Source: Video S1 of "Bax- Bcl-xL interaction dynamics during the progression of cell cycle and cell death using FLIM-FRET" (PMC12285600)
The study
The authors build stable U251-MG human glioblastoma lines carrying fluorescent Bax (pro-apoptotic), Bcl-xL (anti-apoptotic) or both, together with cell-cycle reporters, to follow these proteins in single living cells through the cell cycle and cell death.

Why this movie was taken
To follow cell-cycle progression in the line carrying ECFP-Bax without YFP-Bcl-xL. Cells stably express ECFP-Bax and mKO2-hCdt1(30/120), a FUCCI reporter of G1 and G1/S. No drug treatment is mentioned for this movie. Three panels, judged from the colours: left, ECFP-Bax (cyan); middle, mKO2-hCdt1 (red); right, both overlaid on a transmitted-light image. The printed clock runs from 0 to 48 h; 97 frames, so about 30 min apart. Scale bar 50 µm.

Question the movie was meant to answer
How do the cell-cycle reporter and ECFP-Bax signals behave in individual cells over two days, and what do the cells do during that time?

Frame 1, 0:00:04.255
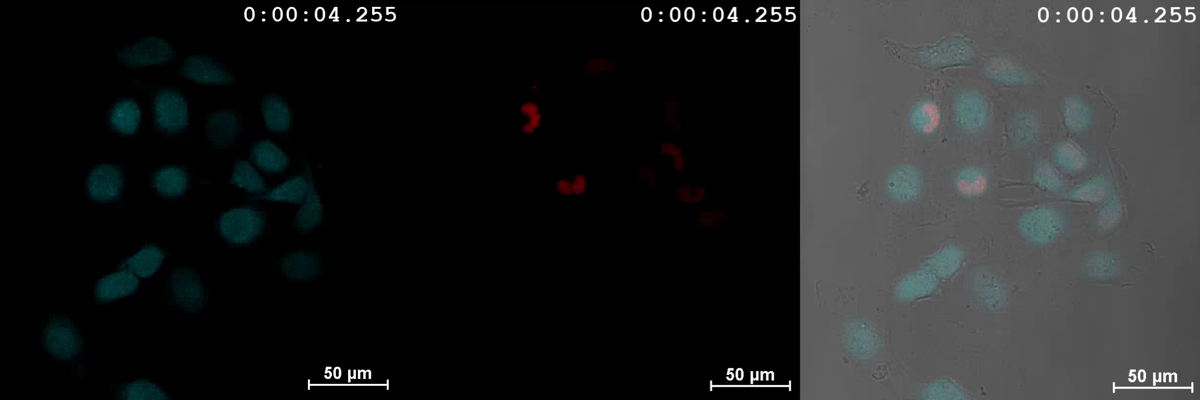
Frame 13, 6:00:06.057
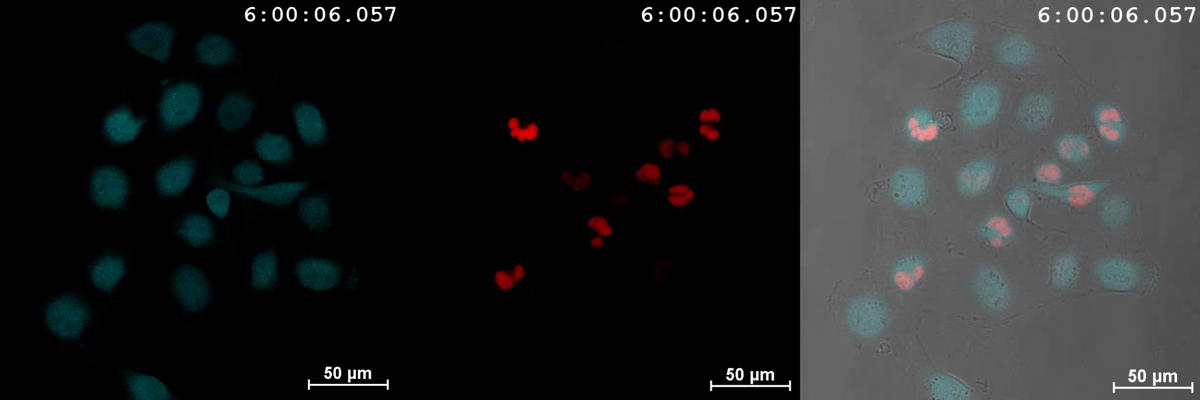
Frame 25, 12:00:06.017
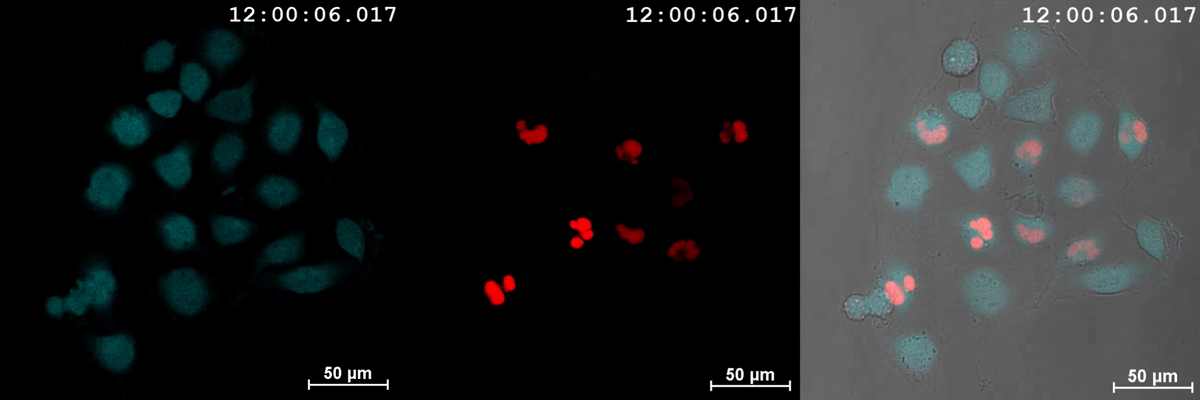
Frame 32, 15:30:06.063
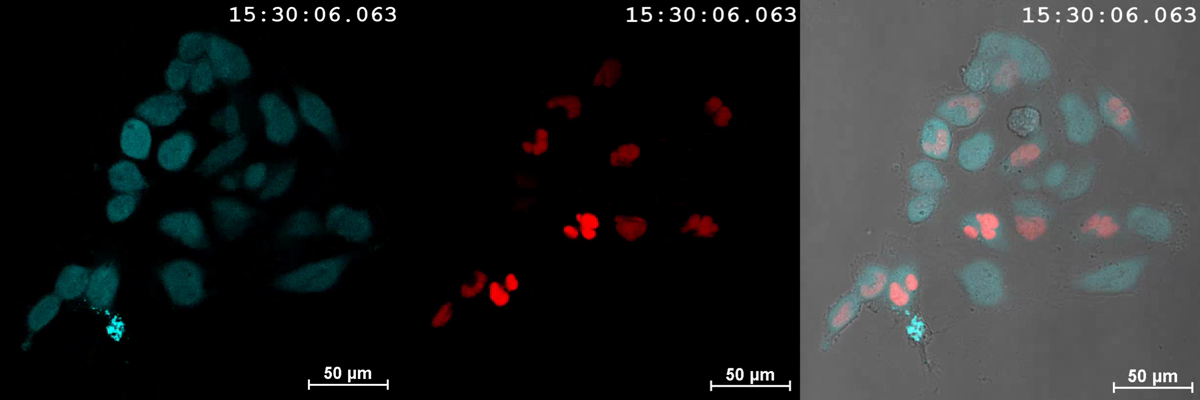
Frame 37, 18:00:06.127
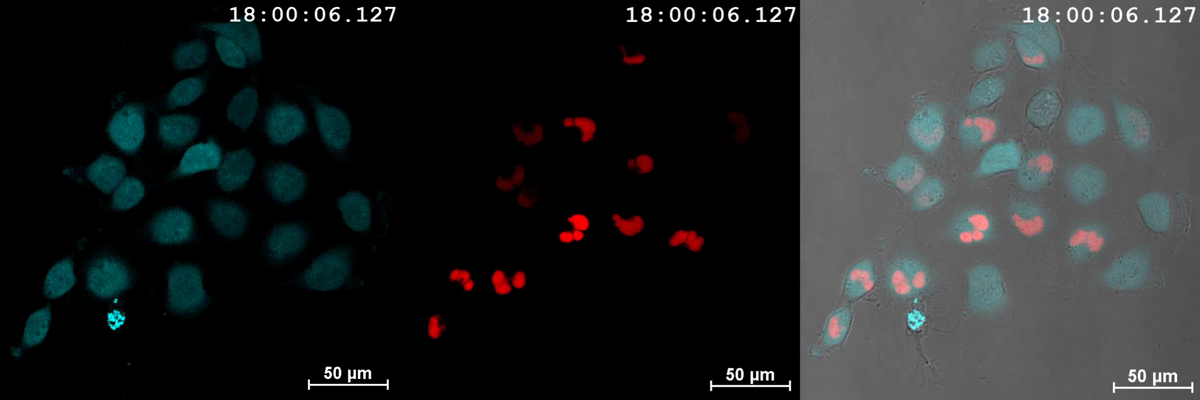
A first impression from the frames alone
The cell that divides multipolarly had been hCdt1-dark for about 28 h first. Followed back through the sheets, this broad cell seems to stay nearly in place from the first frame, with no hCdt1 detected at its position until it rounds at about 28 h. It then breaks into at least three rounded bodies, and four faint hCdt1 patches follow. Its progeny switch hCdt1 on, so it most likely carries the reporter and was probably in S/G2 all that time. Two other cells here take only about 15 h from hCdt1 loss to rounding. Long S/G2 or endoreplication allows extra centrosome cycles in other systems, so a stalled S/G2 may have led to the multipolar split. The notes describe the abnormal division but not this history. The causal link is inference.

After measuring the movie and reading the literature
A long reporter-dark wait before a multi-way split
One tumour cell spent at least 28 hours without its G1 marker and then split into three or four cells, but the only other dividing cell seen dark that long split in two, so 1 of 2 long-dark cells gives no support for the wait causing the abnormal division.

The tests that would show a stalled S/G2 causing this split, namely geminin or DNA content and centrosome number, cannot be run on this movie. The test that can be run, dark time against outcome, gave no support: multipolar in 1 of 2 long-dark cells and 1 of 5 others, too few to separate.

The description of the one cell holds. Cell A was tracked in every frame from just before rounding to the start, moving at most 12.7 px between frames with neighbours about 50-65 px away. Its hCdt1 stays at the display floor (0-1 of 255) in all 56 frames, and at eightfold gain no pulse appears, although newly divided neighbours do. It rounds at 28 h, is at least three bodies by 29.5 h and then about four. hCdt1 in that region climbs from 0 to 11 to 47 within 1.5 h, so the cell carries the reporter and S/G2 is the natural inference. The 28 h is a minimum, because it was dark when filming began.

Cell B, also dark from the first frame, rounds at about 30 h and leaves two daughters. Its identity rests on images during its largest step, 20.9 px. Cell C loses hCdt1 at 20-21 h, rounds at 34.5 h, stays round about 6.5 h and breaks into five or six bodies. Cell H, with a similar wait, shows three lobes and settles as two cells. Three more cells, dark from the start for at least 9.5-13.5 h, each made two. A long wait was therefore neither sufficient (B) nor necessary (C) for a multi-way split. A partial effect is not ruled out; the proportions even lean that way, without significance. In the YFP-Bcl-xL movie one large cell was dark about 25 h, then rounded without dividing while filmed.

I favour a population already prone to abnormal mitosis: hCdt1 nuclei in C and H are lobed before division, and lobed geminin-positive cells in the double line also divide abnormally. That ploidy or centrosomes are responsible is inference.

The paper cites this movie only for stable reporter expression; Figure 3 and Fig. S3 show population FACS, stills and gates. The nearest paper I opened follows FUCCI into multipolar mitosis in polyploid cancer cells. Lengthening G2 alone for 16 h did not disengage centrioles in RPE1 cells. What is left as new is one more cell with this history, with no demonstrated cause.

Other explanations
1. Prolonged S/G2 caused extra centrosomes and so the multipolar split (first reader). For: A's order of events; 1 of 2 v 1 of 5. Against: B waited longer and made two; C split 5-6 ways after about 14 h; in RPE1 cells 16 h in RO-3306 did not cause premature centriole disengagement. Untested here: centrosomes. About 0.15.
2. Endoreplication or polyploid S/G2 in A. For: A is among the largest segmented cells at frames 50-55. Against: no hCdt1 pulse seen; B also grew; no DNA content. About 0.25 as a contributor, overlapping the best explanation.
3. Reporter silence or clipping rather than S/G2. For: clipped floor, no geminin. Against: hCdt1 appears in the daughters within about 30 min. About 0.1 (overlaps).
4. Identity swap of A. Against: steps <=12.7 px v neighbours 48-67 px. About 0.02.
5. Prolonged mitosis. Poor for A (round about 1.5 h), plausible for C (about 6.5 h). About 0.03 for A.

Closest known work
PMC9957731 (opened, passages), nearest: FUCCI time-lapse of polyploid giant cancer cells over about 148 h, with multipolar endomitosis after S/G2. Same: hCdt1 history followed into multipolar mitosis. Differs: ovarian organoid cells, geminin channel, giant cells. Left as new: only one undrugged U251 ECFP-Bax cell with a >=28 h dark lead-in.
PMC6687892 (opened, passages): replication stress prolongs G2 and causes premature centriole disengagement and transient multipolar spindles; G2 prolongation alone (RO-3306, 16 h) does not. Tests the proposed cause more directly than this movie, in RPE1.
PMC13325660 (opened, passages): spontaneous multipolar mitosis, MCF10A/MCF7; no prior S/G2 length in the passages returned.
Abstract only: PMC12128980 (FUCCI after CDK2 inhibition, multipolar and polyploid fates), PMC6721694 and PMC3208627 (polyploid or tetraploid cells divide multipolarly), PMC5474744 (mitotic delay and centriole disengagement; a lead for C, not A).

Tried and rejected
Identity swap, a missed hCdt1 pulse and a reporter-negative cell were tested for A and found unlikely. No near-duplicate frames. Area as evidence of polyploidy was rejected: brightness rises and B grows too. My earlier wording that B never moved near a neighbour's distance is withdrawn, as that distance was not measured. G is only provisional because of segmentation merges. A blebbing division in the top cell at about 14 h, and an early two-way division at about 3 h, were seen but not counted. Multipolar divisions in S2 and S3 were not counted exhaustively.

